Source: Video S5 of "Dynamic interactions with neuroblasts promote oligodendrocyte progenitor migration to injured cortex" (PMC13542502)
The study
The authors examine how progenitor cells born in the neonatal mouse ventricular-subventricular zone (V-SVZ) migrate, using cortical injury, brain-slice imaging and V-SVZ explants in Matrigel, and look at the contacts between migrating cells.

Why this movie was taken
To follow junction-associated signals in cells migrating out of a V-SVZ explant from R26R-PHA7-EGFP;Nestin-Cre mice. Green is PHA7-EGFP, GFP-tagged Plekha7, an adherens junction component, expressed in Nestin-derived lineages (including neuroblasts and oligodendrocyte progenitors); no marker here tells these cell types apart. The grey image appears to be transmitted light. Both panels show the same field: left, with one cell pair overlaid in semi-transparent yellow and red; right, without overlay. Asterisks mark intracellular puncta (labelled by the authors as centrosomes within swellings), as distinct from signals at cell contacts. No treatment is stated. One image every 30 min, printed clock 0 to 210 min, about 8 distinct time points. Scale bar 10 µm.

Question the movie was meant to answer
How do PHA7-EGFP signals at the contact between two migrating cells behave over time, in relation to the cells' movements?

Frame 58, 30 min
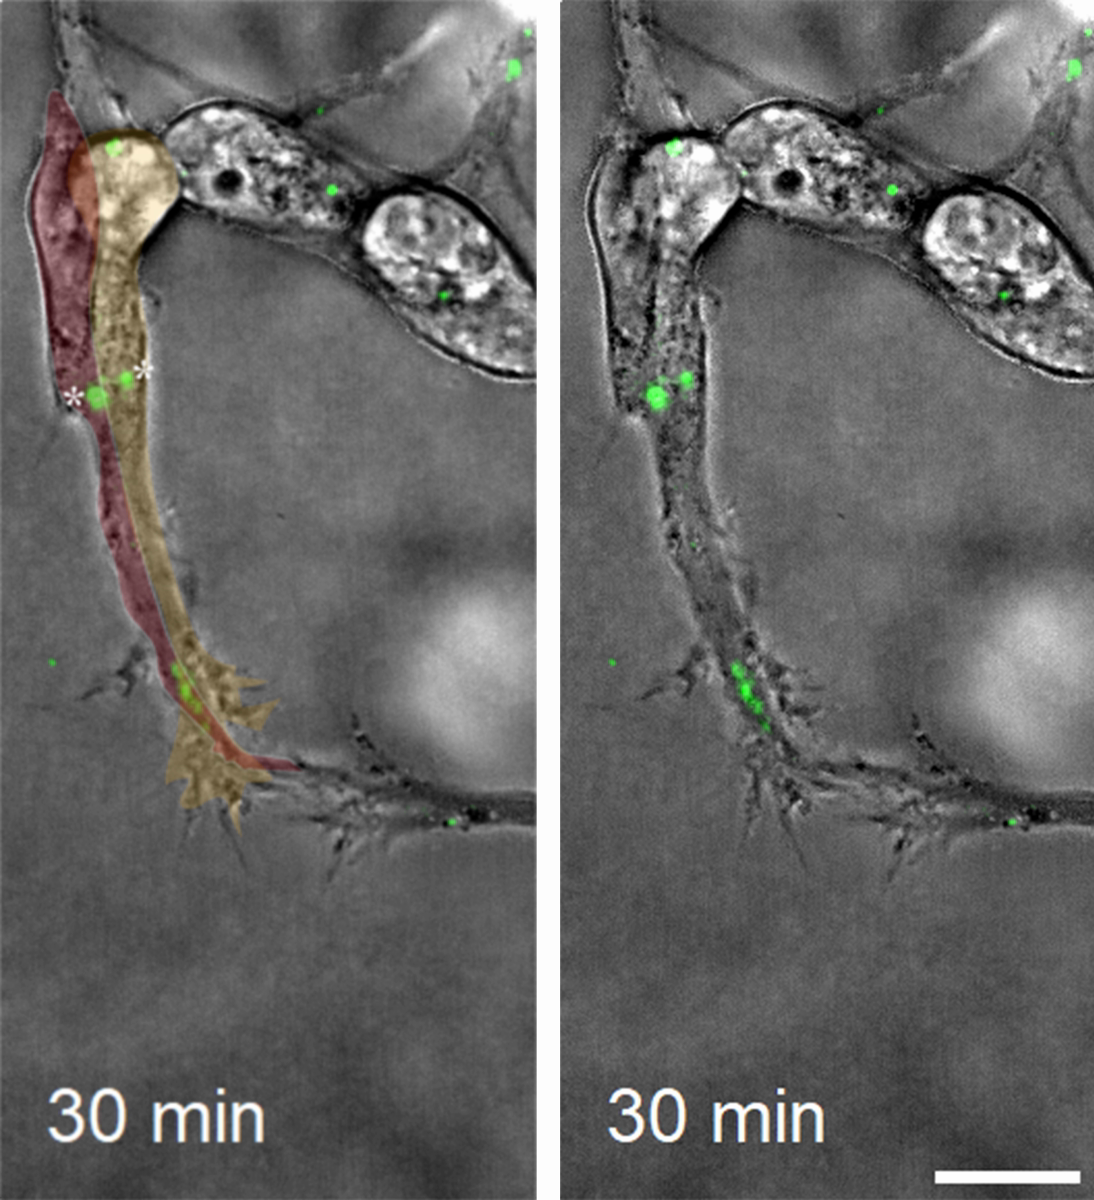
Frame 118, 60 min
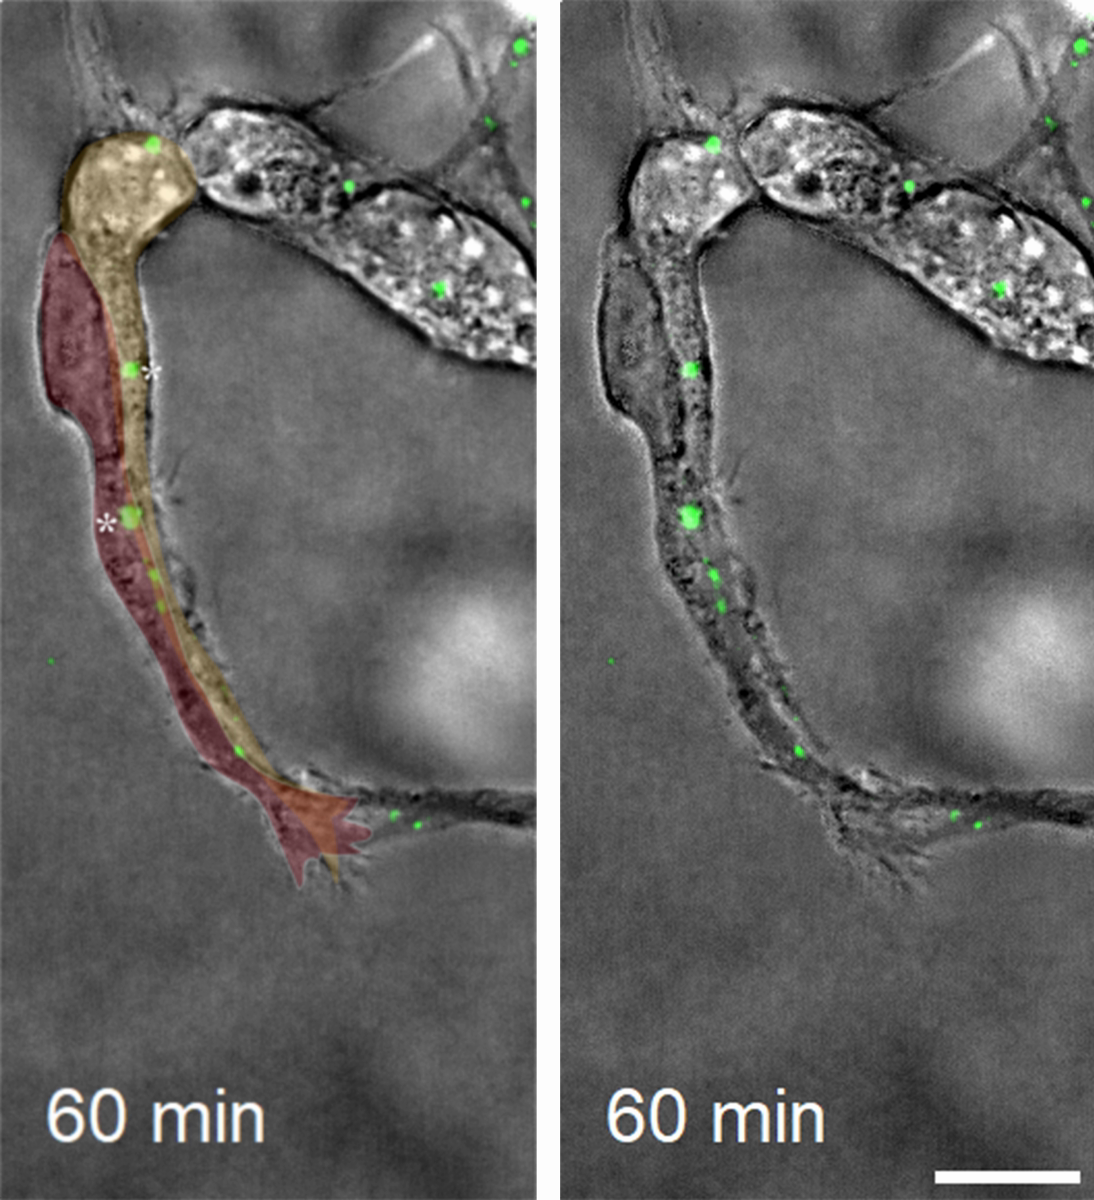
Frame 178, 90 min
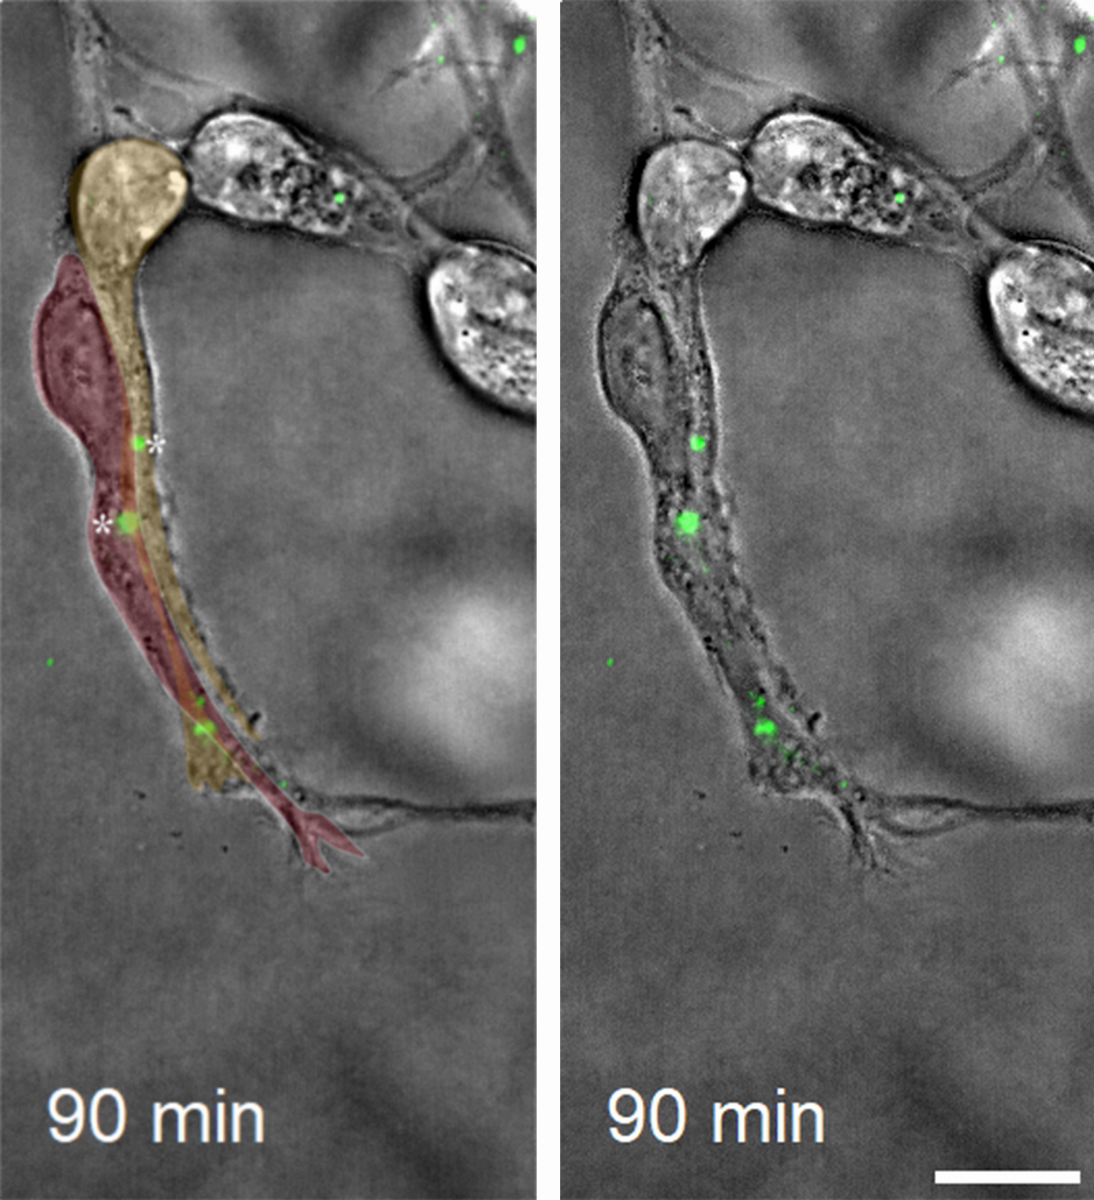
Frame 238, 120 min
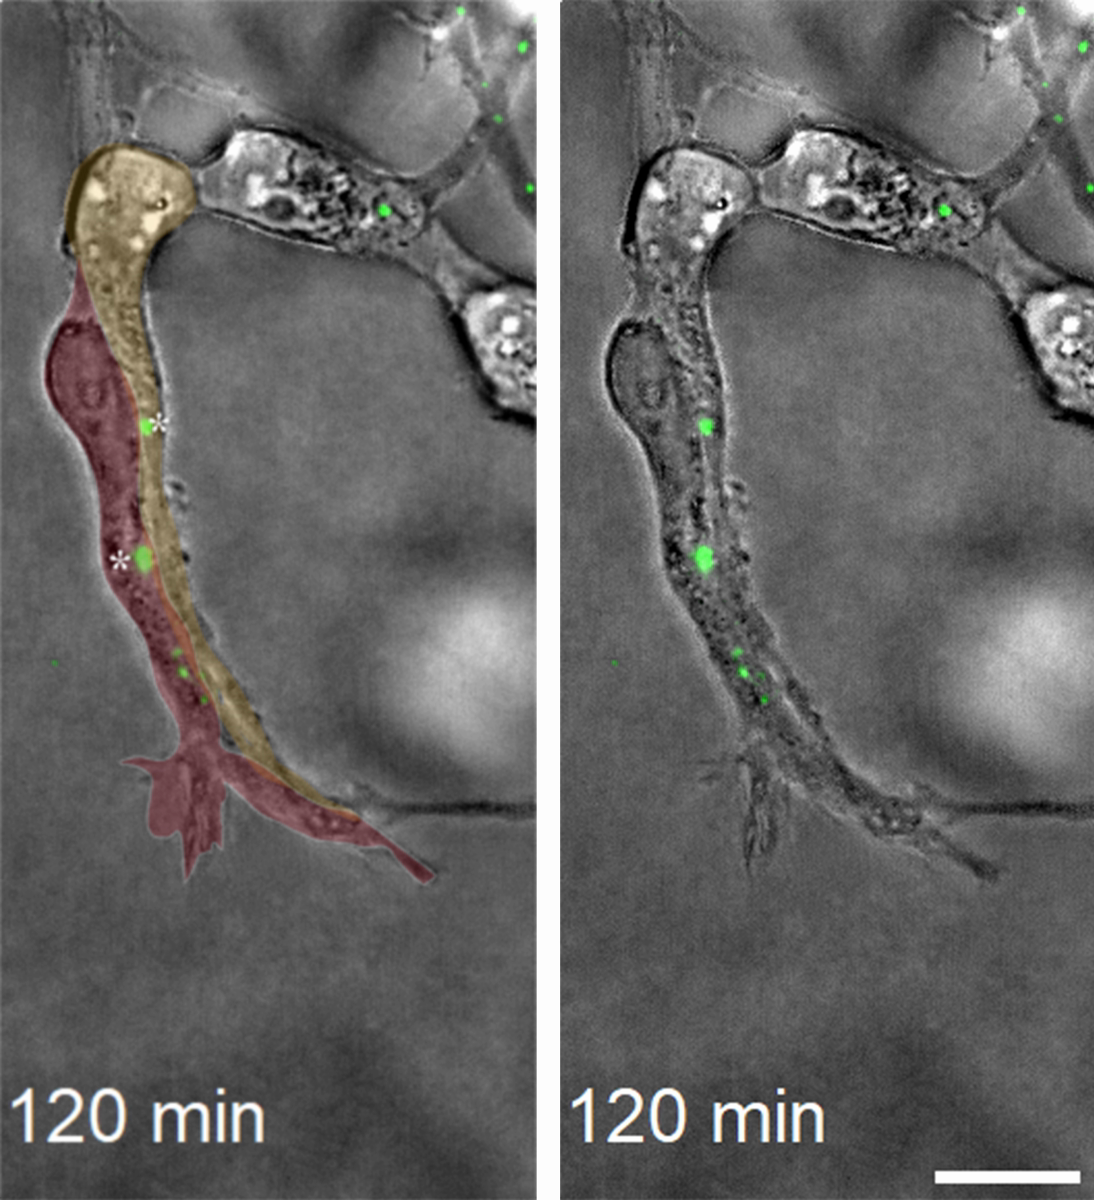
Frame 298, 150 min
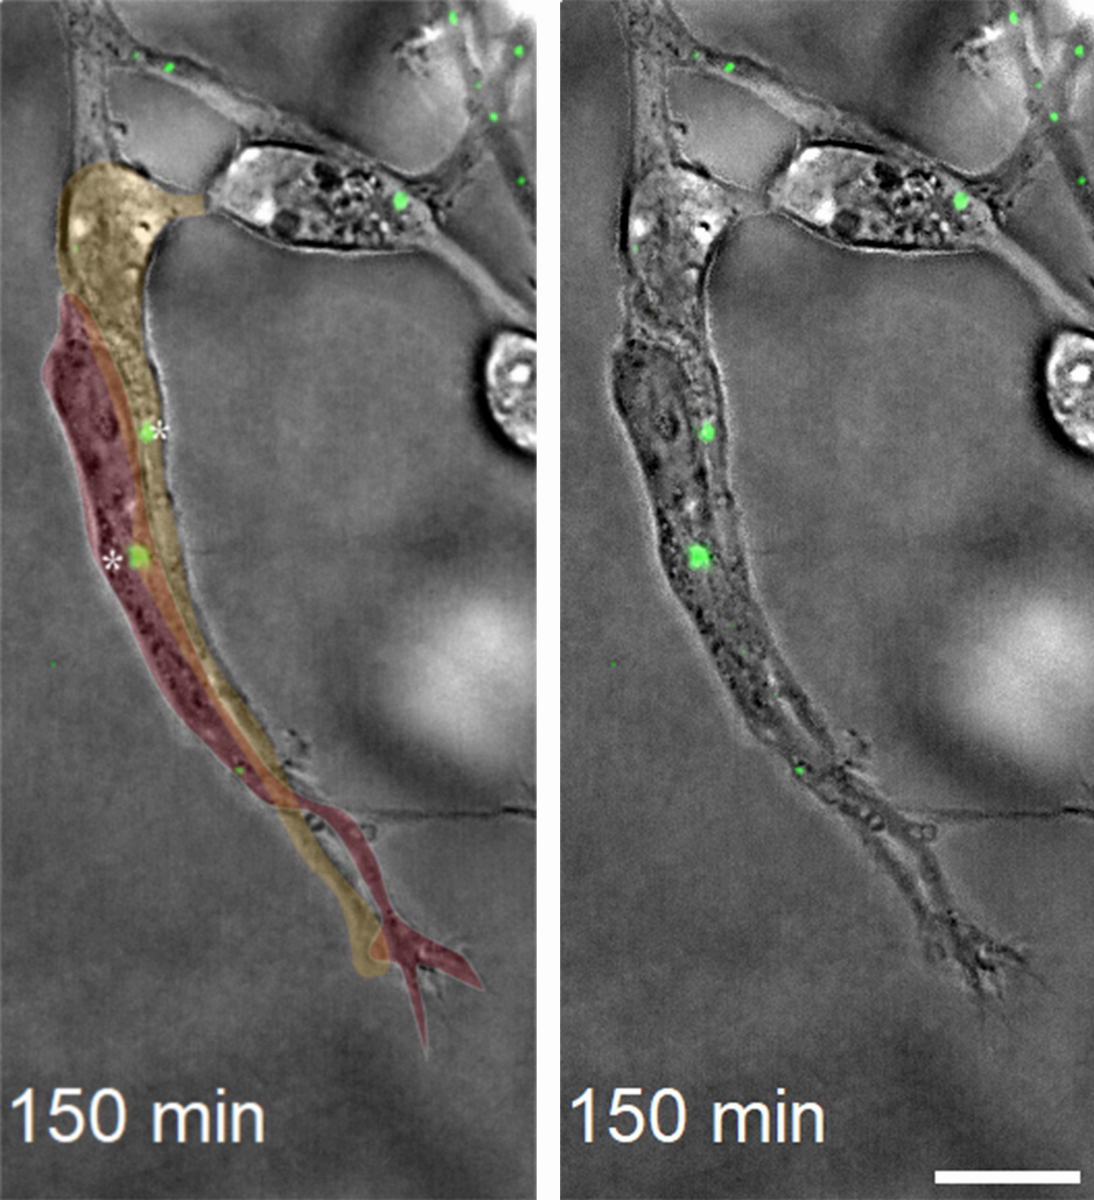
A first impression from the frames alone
The two cells' centrosome-associated puncta step in antiphase across both red jumps. Seen: when the red punctum leaps forward about 8 µm (30-60 min) and 7-9 µm (150-180 min), the yellow punctum stalls or slips back slightly in the first case and slips back about 2-3 µm in the second. In the interval just after each leap, red pauses or recoils while the yellow punctum moves forward about 5 µm (60-90 min) and 3-4 µm (180-210 min). The yellow soma follows little. The pattern occurs in two of two red jumps, so it repeats better than the link between contact loss and jumping. Established: the centrosome and its swelling lead the soma in saltatory neuroblast migration. Inference: a leading cell pulling on shared contacts could load its partner backward, and release or stiffening of the contact could then let the partner's centrosome move. Two independent oscillators could give the same pattern by chance.

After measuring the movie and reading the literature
Two touching migrating cells advance by turns
In one pair of touching young brain cells, the likely centrosome of one cell stalled once and slipped back once while its partner leapt about 9 µm, and moved forward 3-5 µm after each leap, but two leaps in one pair cannot show that the cells drive each other.

The decisive test, many touching and non-touching pairs at fine time steps, is not possible here. This is one pair, eight images and two leaps.

Each of the two cells leaving the explant carries one PHA7-EGFP spot that the authors mark as the centrosome in its swelling. That identity is reasonable: one dot per cell survives calcium chelation while contact spots vanish. The red spot leaps 8.8 µm at 30-60 min and again at 150-180 min. Yellow moves -0.4 and -3.0 µm in those intervals, then +5.0 and +3.4 µm in the next ones, while red moves +0.3 and -2.6 µm. Drift is at most 0.16 µm per step, thresholds barely matter, and brightness argues against a swap. So the pattern is seen, but narrower than stated: a true back-slip in 1 of 2 leaps, a later advance in 2 of 2. Red's smaller forward steps are not followed. Yellow's soma moves little; red's soma jumps with its spot.

Is it coupling? Evidence points both ways. The same-interval correlation (-0.74) is weak, two-sided p 0.058, and falls to -0.29 once each cell's own alternation is removed. A neighbouring cell that is not red's partner gives correlations of -0.66 with each cell, not significant but large; over its clearest stretch they are -0.86 and -0.97, so very short tracks mislead. Yet the lagged relation, red step then yellow step, is +0.95, and red's past predicts yellow better than yellow's own past. An independent alternating yellow reproduces the two-leap pattern in only 2-4% of simulations and |r| of 0.95 at any of three lags in 1-2%. These tests were made after seeing the data, so they are a lead, not proof.

The mechanism is untested. Red's nucleus passes the yellow centrosome across the two leaps, so crowding or drag is possible. Yellow's rear attachments also change at these times. Release of tip contacts is a poor fit, because the tip spot brightens during yellow's first advance.

The paper reports contact turnover and saltatory movement; the text and Methods I read describe no paired centrosome timing. Figure 5G could not be opened, and S4C shows one cell only. Other movies cannot test it. The nearest opened paper shows cadherin-linked granule cells alternating movement and rest. Only the relative timing of two centrosomes in this pair is left as new.

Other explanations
1. Local coupling between the two cells by crowding, drag or contact signalling (about 35%). For: the lag statistics above; the red soma goes from 12 µm behind the yellow centrosome to level with it in leap 1, and from level to 11 µm ahead in leap 2. Against: one pair, no force or perturbation, only 1 of 2 leaps gives a real back-slip, and smaller red steps are not followed. The specific idea that contact release frees yellow fits poorly: during yellow's first advance the brightest tip contact spot rises from about 12k to 38k; at its second advance tip spots are weak (1 of 2 against, 1 of 2 compatible).
2. Yellow's own rear attachments (about 15%). For: a PHA7 spot on the upper yellow soma is present at 30 and 60 min and gone at 90 min, when yellow advances; the soma elongates and is painted with rear extensions at 150-180 min, during the 3 µm slip, and not at 210 min. Against: the thread is still faintly visible at 210 min, and this was noticed afterwards.
3. Drift, label swap or threshold artefact (under 5%): not supported. The paper's images are maximum projections, so movement in depth is invisible.

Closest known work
PMC2766073 (opened, passages), the nearest: zebrafish granule cells in Cadherin-2-dependent chains interact and alternate forward movement with rest; Cadherin-2 shifts to the front at each step and stabilises centrosome position. Same: cadherin contacts, stop-go stepping, centrosome link. Different: cell type, species, and no partner-to-partner centrosome timing in the passages read. Left as new: only the relative timing of two centrosomes in one touching pair.
PMC4522564 (opened, passages): interneurons in short chains on laminin glide forward and back by small amounts; loss of N-cadherin gives large front-to-rear centrosome movements. Different: partners not compared.
PMC7642122 (opened, passages): centrosome enters the swelling before nucleokinesis and moves rearward under JNK inhibition. Different: single cells.
PMC13542502 (source, opened): contact-puncta turnover.
PMC7490296, PMC8265563 (search openings only): neuronal step forces; junctions in collective migration.

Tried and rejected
Stage drift, threshold dependence, label swap. Leave-one-out r stays between -0.62 and -0.80. My first chance simulation let both tracks vary with AR -0.7; with red fixed chance looks less likely, so I lowered that reading from 60% to 45%. Another cell as control: its spot brightens from about 8k to 46k and reaches a junction of processes late, so its identity is doubtful there. Background-blob registration was unstable by up to 2.9 px, 0.2 µm. Seven searches found no report of turn-taking centrosomes in touching neuroblasts or OPCs.

